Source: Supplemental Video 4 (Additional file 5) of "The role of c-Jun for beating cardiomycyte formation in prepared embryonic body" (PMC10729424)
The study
The authors delete the c-Jun gene in mouse embryonic stem cells with CRISPR-Cas9, form embryoid bodies (cell aggregates) by the hanging drop method in differentiation medium, and ask what role c-Jun plays in early cardiac differentiation.

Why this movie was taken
It is part of a co-culture experiment in which c-Jun-knockout cells, stably expressing the red fluorescent protein mCherry to tell them apart, are mixed with unlabelled wild-type cells in different proportions. This one is an embryoid body made at a 9/1 knockout/wild-type ratio, filmed on day 6 of differentiation. It is a single panel; the first and last frames are transmitted-light (bright-field) views with no red signal visible. mCherry would mark the knockout cells, but whether fluorescence appears in other frames is not stated. The blue circle and cross are an overlay, not part of the sample. No clock or scale bar is visible; frame interval and scale are not given.

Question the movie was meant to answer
Does an embryoid body of this cell mixture show any spontaneous movement at day 6, and if so, where and with what pattern over time?

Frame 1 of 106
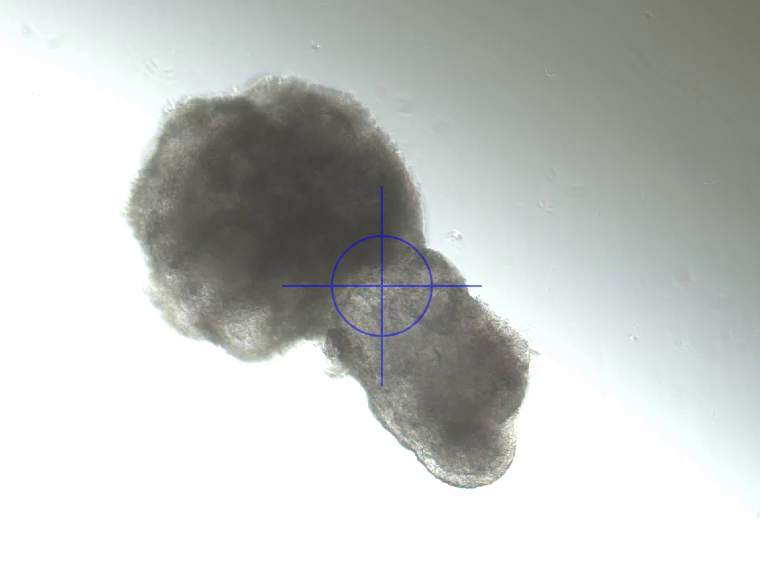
This embryoid body is a free ball of differentiating mouse embryonic stem cells, nine c-Jun-knockout cells to one wild-type at mixing, now at day 6. In such aggregates generally, cells leave pluripotency and form the three germ layers, and part of the mesoderm becomes cardiomyocytes. Early cardiomyocytes depolarise spontaneously through calcium cycling and pacemaker currents, calcium drives actomyosin in immature sarcomeres, and gap junctions spread each impulse so that a patch twitches as one and pulls its passive neighbours. c-Jun, an AP-1 transcription factor, is being tested for its part in reaching that state, and rhythmic contraction would be the functional readout.

The aggregate has grown into two joined parts: a large, thick lobe that blocks most transmitted light, and a thinner, elongated lobe extending from it. The thin lobe ends in a smooth, translucent rim, probably an organised epithelial layer such as visceral endoderm over a cavity or looser tissue, though bright-field cannot identify it. The two lobes could reflect uneven growth or two fused aggregates. Without visible mCherry, knockout and wild-type cells cannot be told apart here. One frame cannot show beating; repeated local shortening with recoil, rather than whole-body drift, would indicate it.

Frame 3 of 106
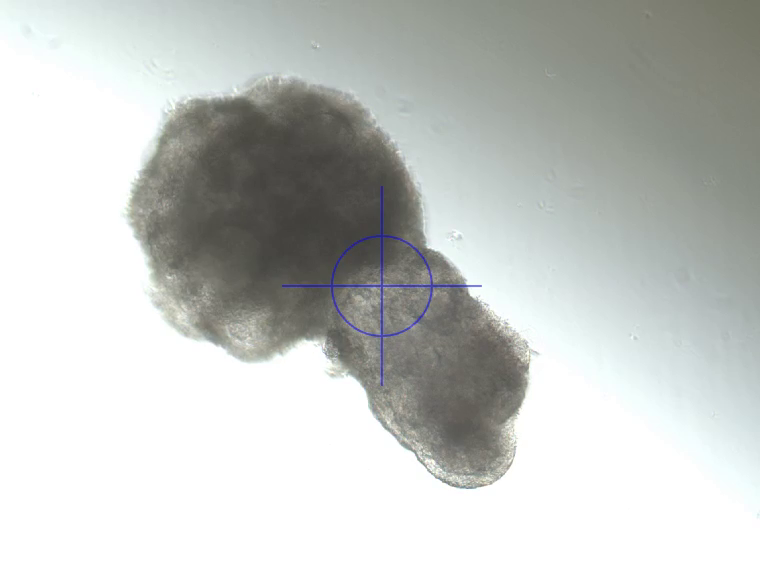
The embryoid body has begun to move, although the change is almost too small to see. Between frames 1 and 3 both lobes shift slightly along the long axis, toward the free end of the thin lobe, while debris in the medium stays where it was. The thick lobe makes its step first, mostly between frames 1 and 2, and the thin lobe follows more gradually. The outlines, the notch and the translucent rim keep their shape.

Still debris argues against stage drift or a camera shift, so tissue force is the likelier source. A patch of early cardiomyocytes shortening near the lobes' junction could draw the thick lobe along in this way, but a settling aggregate or a slow current could also nudge it. A single displacement is not yet a beat; only its return and repetition would show that calcium-driven contraction and elastic recoil are at work.

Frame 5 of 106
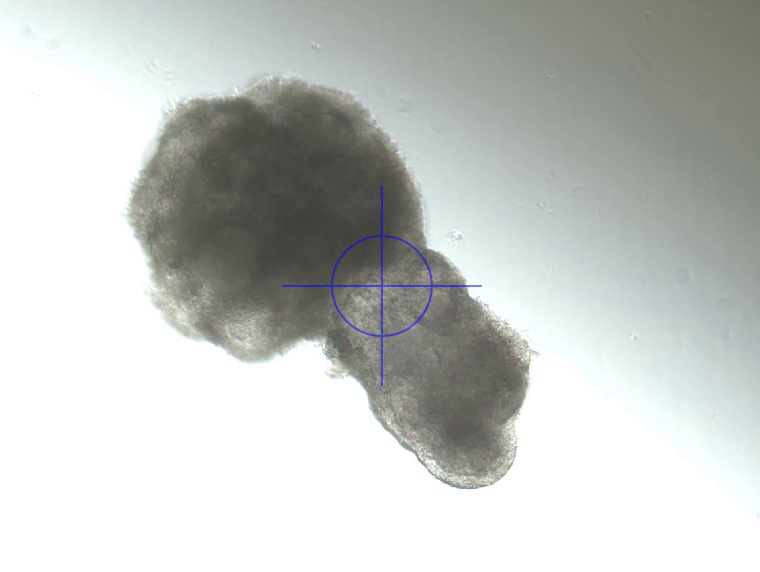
The thin lobe swings outward along its axis between frames 3 and 5, continuing the movement that began at frame 1. Its tip, its dark core and the small dark streak near the junction travel together by almost the same amount, so the tissue is carried nearly as a block rather than stretched. The thick lobe has almost finished its own smaller shift in the same direction. By frame 5 the thin lobe has moved about half a percent of its length.

Such a small, coherent displacement would fit a contracting group of cardiomyocytes pulling on compliant neighbours, with the free lobe amplifying the motion like a lever. Which cells shorten cannot be read from it, because passive tissue moves with whatever pulls it. Outward travel of the tip also need not be the contraction itself, since release of an earlier pull could produce it. The cue to look for now is recoil along the same path.

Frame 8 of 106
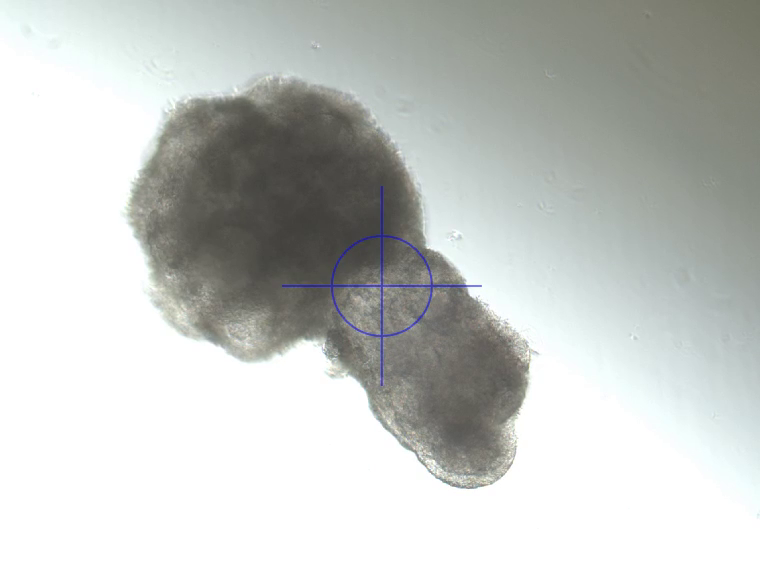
The thin lobe reaches its outermost position at about frame 6 and then recoils, so that by frame 8 it has covered nearly half of the way back. Its core, rim and tip retrace the outward path together, and the thick lobe returns in the same direction, slightly ahead. The outline does not change shape noticeably.

Outward travel followed at once by return is what a twitch in elastic tissue should give: force rises as calcium activates the myofilaments, then falls as calcium is cleared and the stretched or displaced neighbours spring back. A steady drift or settling would not reverse. The lobe does not pause at its outer position, so tension is probably not held there. One excursion could still be a chance disturbance of a free-floating aggregate, and the mixed population of knockout and wild-type cells cannot be told apart without the mCherry signal.

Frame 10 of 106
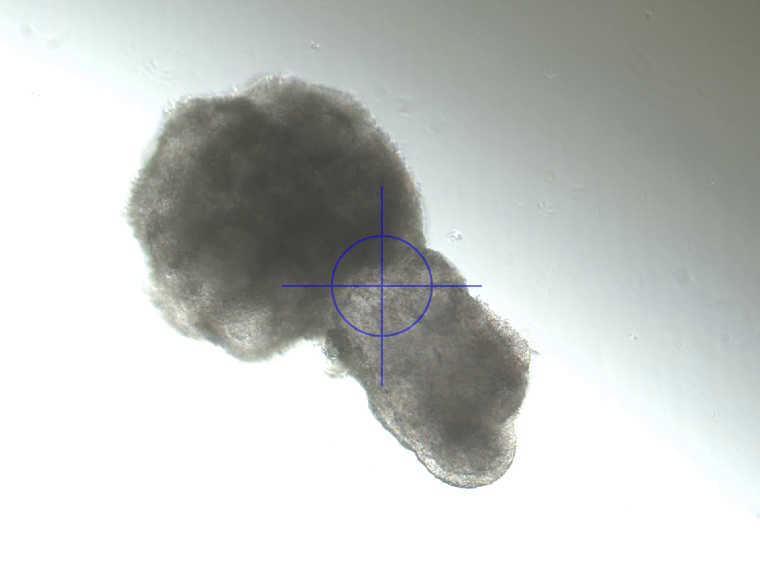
The embryoid body completes its first full excursion: by frame 10 the thin lobe has returned almost to where it stood in frame 1, and the thick lobe has moved back too. The whole swing, out and back, has taken about nine to ten frames. The smooth rim and the notch beside the free end return with the lobe, so the tissue has recoiled elastically without lasting deformation.

Both lobes travel in the same direction along the long axis, the thin lobe further than the thick one, so the aggregate probably rocks or slides as a partly rigid body, with only slight strain inside each lobe. That is consistent with a contractile patch small relative to the tissue it drives, perhaps near the junction, although the position of the patch is a guess. A second swing of the same duration would make spontaneous beating much more likely than a single disturbance.

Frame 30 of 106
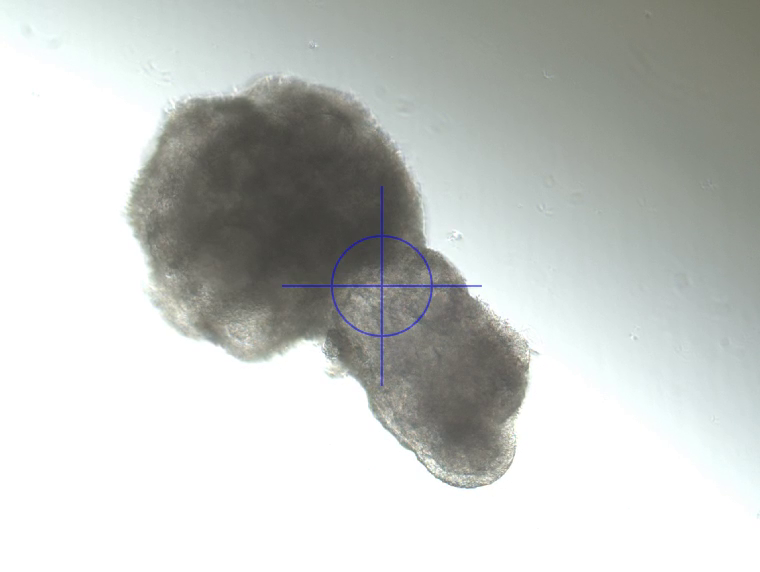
The embryoid body repeats its movement twice between frames 10 and 30, so it is very probably beating. The thin lobe swings outward to about frames 15 and 25 and returns at about frames 20 and 30, with an interval close to nine and a half frames. Frames 10 and 30 look alike because both catch the lobe near its innermost position, not because it stayed still.

The return to the same place at the same interval points to cells that depolarise spontaneously and recruit their neighbours through gap junctions; a loose current or settling would not keep such time. The motion is nearly continuous, with little or no pause at either extreme, and the displacement stays near half a percent of the lobe's length. In another mouse embryoid-body protocol, cardiac reporter signal appeared at day 7 and beating was scored at day 8 [PMC10418709], so rhythmic motion at day 6 would be early for that protocol. Without visible mCherry, it cannot be assigned to knockout or wild-type cells.

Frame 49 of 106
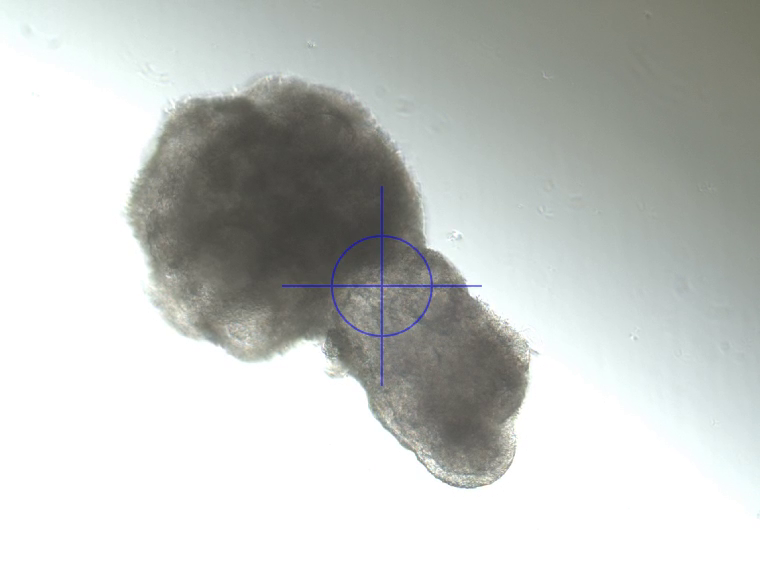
The embryoid body keeps beating through frame 49, with two more outward swings of the thin lobe, greatest at about frames 34 and 44 and reversed by about frames 40 and 49. The interval remains near nine and a half frames and the travel near half a percent of the lobe's length. Frame 49, like frame 30, happens to fall near the innermost position, so the two frames look the same although the lobe has moved between them.

The thin lobe's lower flank shifts in step with its tip and core, so the faint changes there belong to the beat. The thick lobe also moves on each cycle, by roughly half as much, and starts forward slightly before the thin lobe swings fully out. One guess is that shortening begins near the junction, draws the thick lobe toward it and then displaces the free lobe; a rocking aggregate could give a similar lag. The resting outline is unchanged, so the tissue shows no visible growth or reshaping.

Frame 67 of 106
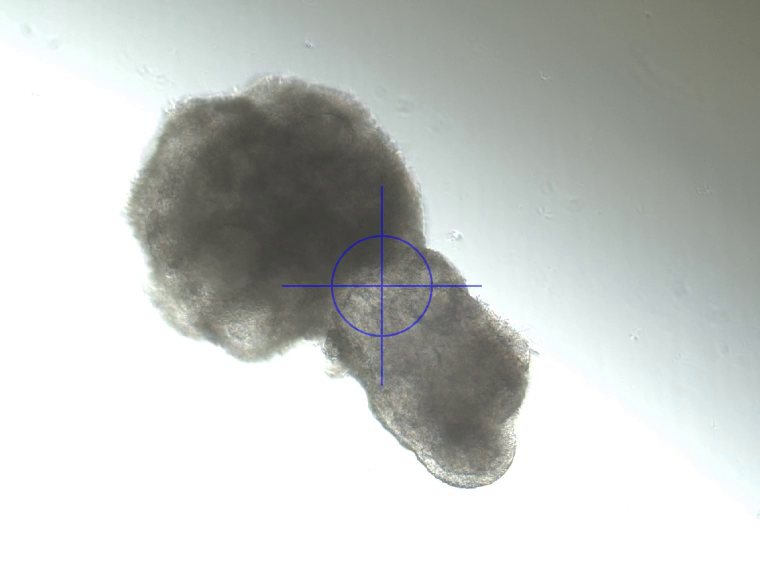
The embryoid body beats twice more between frames 49 and 67. The thin lobe is furthest out at about frames 53 and 63 and back near its innermost position at about frames 58 and 67 to 68, so the rhythm has neither slowed nor skipped. The small dark streak inside the thin lobe, near the junction, moves toward the free end and back with the surrounding tissue on each beat. It therefore behaves as part of the carried tissue and is not evidence of a separate twitching site.

An even interval over successive beats would suit one dominant pacemaker region, with the other contractile cells electrically following it; competing foci would be expected to make the interval wander. Membrane pacemaker currents and calcium release from internal stores could both set such a rhythm, and motion alone cannot separate them. The constant amplitude suggests that the same coupled patch is recruited each time.

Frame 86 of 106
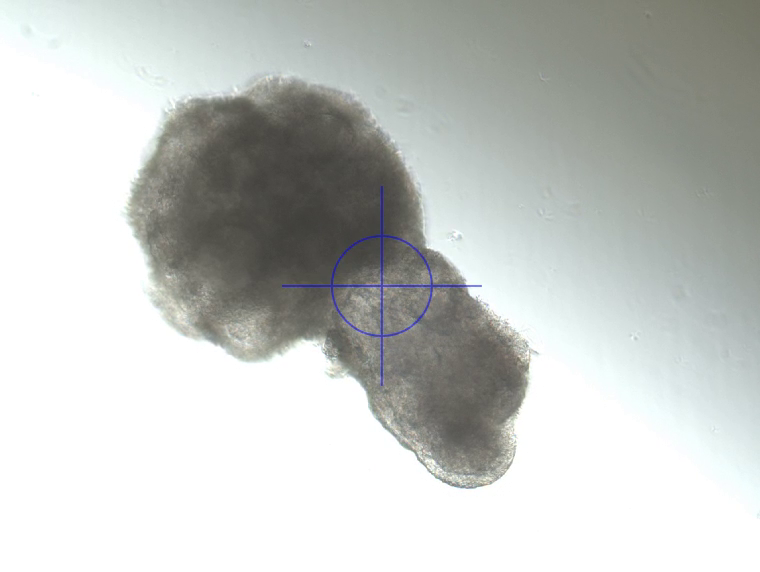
The embryoid body continues its regular beat through frame 86, with outward swings of the thin lobe greatest at about frames 72 and 82 and returns at about frames 77 and 87. The faint differences in the thin lobe around frames 81 to 84 are the crest of one of these swings and the recoil after it, and the lobe's edge moves with them.

The beat-to-beat interval still lies close to nine and a half frames, so the cells reset and fire again with little variation. The thin lobe shows the motion best, partly because it travels further and partly because its translucent tissue has sharper edges and texture; in the thick lobe only the outer margins reveal the smaller shift, and a contractile site in its opaque centre would be hidden. Rhythmic beating shows that at least some cells in this mostly knockout mixture probably reached a contractile cardiac state, but not whether those cells lack c-Jun.

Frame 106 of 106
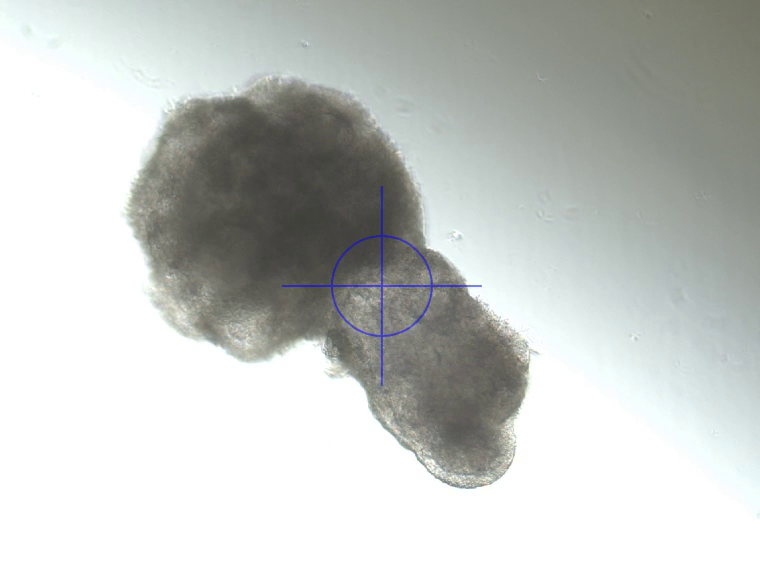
The embryoid body beats to the end of the movie. The thin lobe swings out to about frames 91 and 101 and returns at about frames 96 and 105, and frame 106 again falls near its innermost position. The changes around frames 99 to 103 are one such swing, in which the dark streak, core, rim and tip move together.

The last beats keep the interval and approximately the size of the first, and the lobe still returns to nearly its original resting place. The cells therefore show no visible fatigue, arrest or lasting change in tissue tension over eleven swings. The overall shape is also unchanged, so no growth or remodelling can be seen on this time scale. The motion is small, which would fit few or immature cardiomyocytes working against much passive tissue. Calcium imaging and sarcomere staining together with mCherry would show which cells generate it and whether they are knockout or wild-type.

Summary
This day-6 embryoid body beats weakly but very regularly. Its thin lobe swings outward along its axis and back 11 times, furthest out near frames 6, 15, 25, 34, 44, 53, 63, 72, 82, 91 and 101. The interval is about 9.5 frames with almost no variation. Each swing is close to half a percent of the lobe's length, rises over four to five frames and returns over about five, with little or no pause. The tip, core and rim of the thin lobe move together, and the thick lobe moves the same way by roughly 60 percent as much, while debris around the aggregate stays still. The lobes show little internal strain and no growth or remodelling.

Early cardiomyocytes are the likely source. In other embryoid bodies they depolarise spontaneously, calcium activates their myofilaments, gap junctions make a patch shorten together, and elastic neighbours recoil. The movie reports only the movement, so the cell type, the calcium cycle and the site of force are inferred.

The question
Yes: there is spontaneous rhythmic movement at day 6, clearest in the thin lobe and smaller in the thick lobe's visible margins, with an even beat from first frame to last. Frames 1, 10, 30, 49, 67, 86 and 106 all lie near the innermost position, so comparing them alone makes the aggregate look still. Stationary debris and motion of both edges and interior argue against a focus or compression artefact. As a control, the study's wild-type embryoid body, measured in the same way, shows no rhythm, whereas both the knockout embryoid body with a bulge and the knockout-only day-6 embryoid body do, so wild-type cells do not seem to be required for beating. These are single aggregates, the wild-type one has no stated age, and mCherry is not visible here, so neither a c-Jun effect nor the genotype of the beating cells can be concluded. Without a frame interval, the rate in beats per minute is unknown.

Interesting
1. The interval varies by only about one percent. One dominant pacemaker region with coupled followers could explain this. Confidence is high for the regularity and low for the mechanism. Timed calcium imaging with an HCN-channel blocker, a calcium-store blocker and a gap-junction blocker would test it.

2. The thick lobe steps toward the thin lobe about one frame before the thin lobe is fully out, so the lobes first approach and then separate. Shortening near the junction could pull the thick lobe and then displace the free one, but rocking of the aggregate on its support could also do this. It is not settled which part of the swing is contraction. Confidence is low, because the motion is tiny and the thick lobe's centre is opaque. Faster imaging from two angles, troponin staining and a myosin inhibitor would locate the force.

3. A thinner lobe beside a dense body also moves rhythmically in the study's knockout embryoid bodies, and their caption assigns beating to the bulge in one of them. The bulge may favour cardiac differentiation: extraembryonic-endoderm-conditioned medium raises the share of beating embryoid bodies [PMC2958120], and the smooth rim here might be such an epithelium. Loss of c-Jun might itself help, since knocking it out in human embryonic stem cells increased cardiomyocyte yield [PMC10442936]. Alternatively, thin tissue simply reveals motion better. Confidence is low. Endoderm and cardiac staining alongside mCherry, in several matched aggregates of each genotype, would separate these.

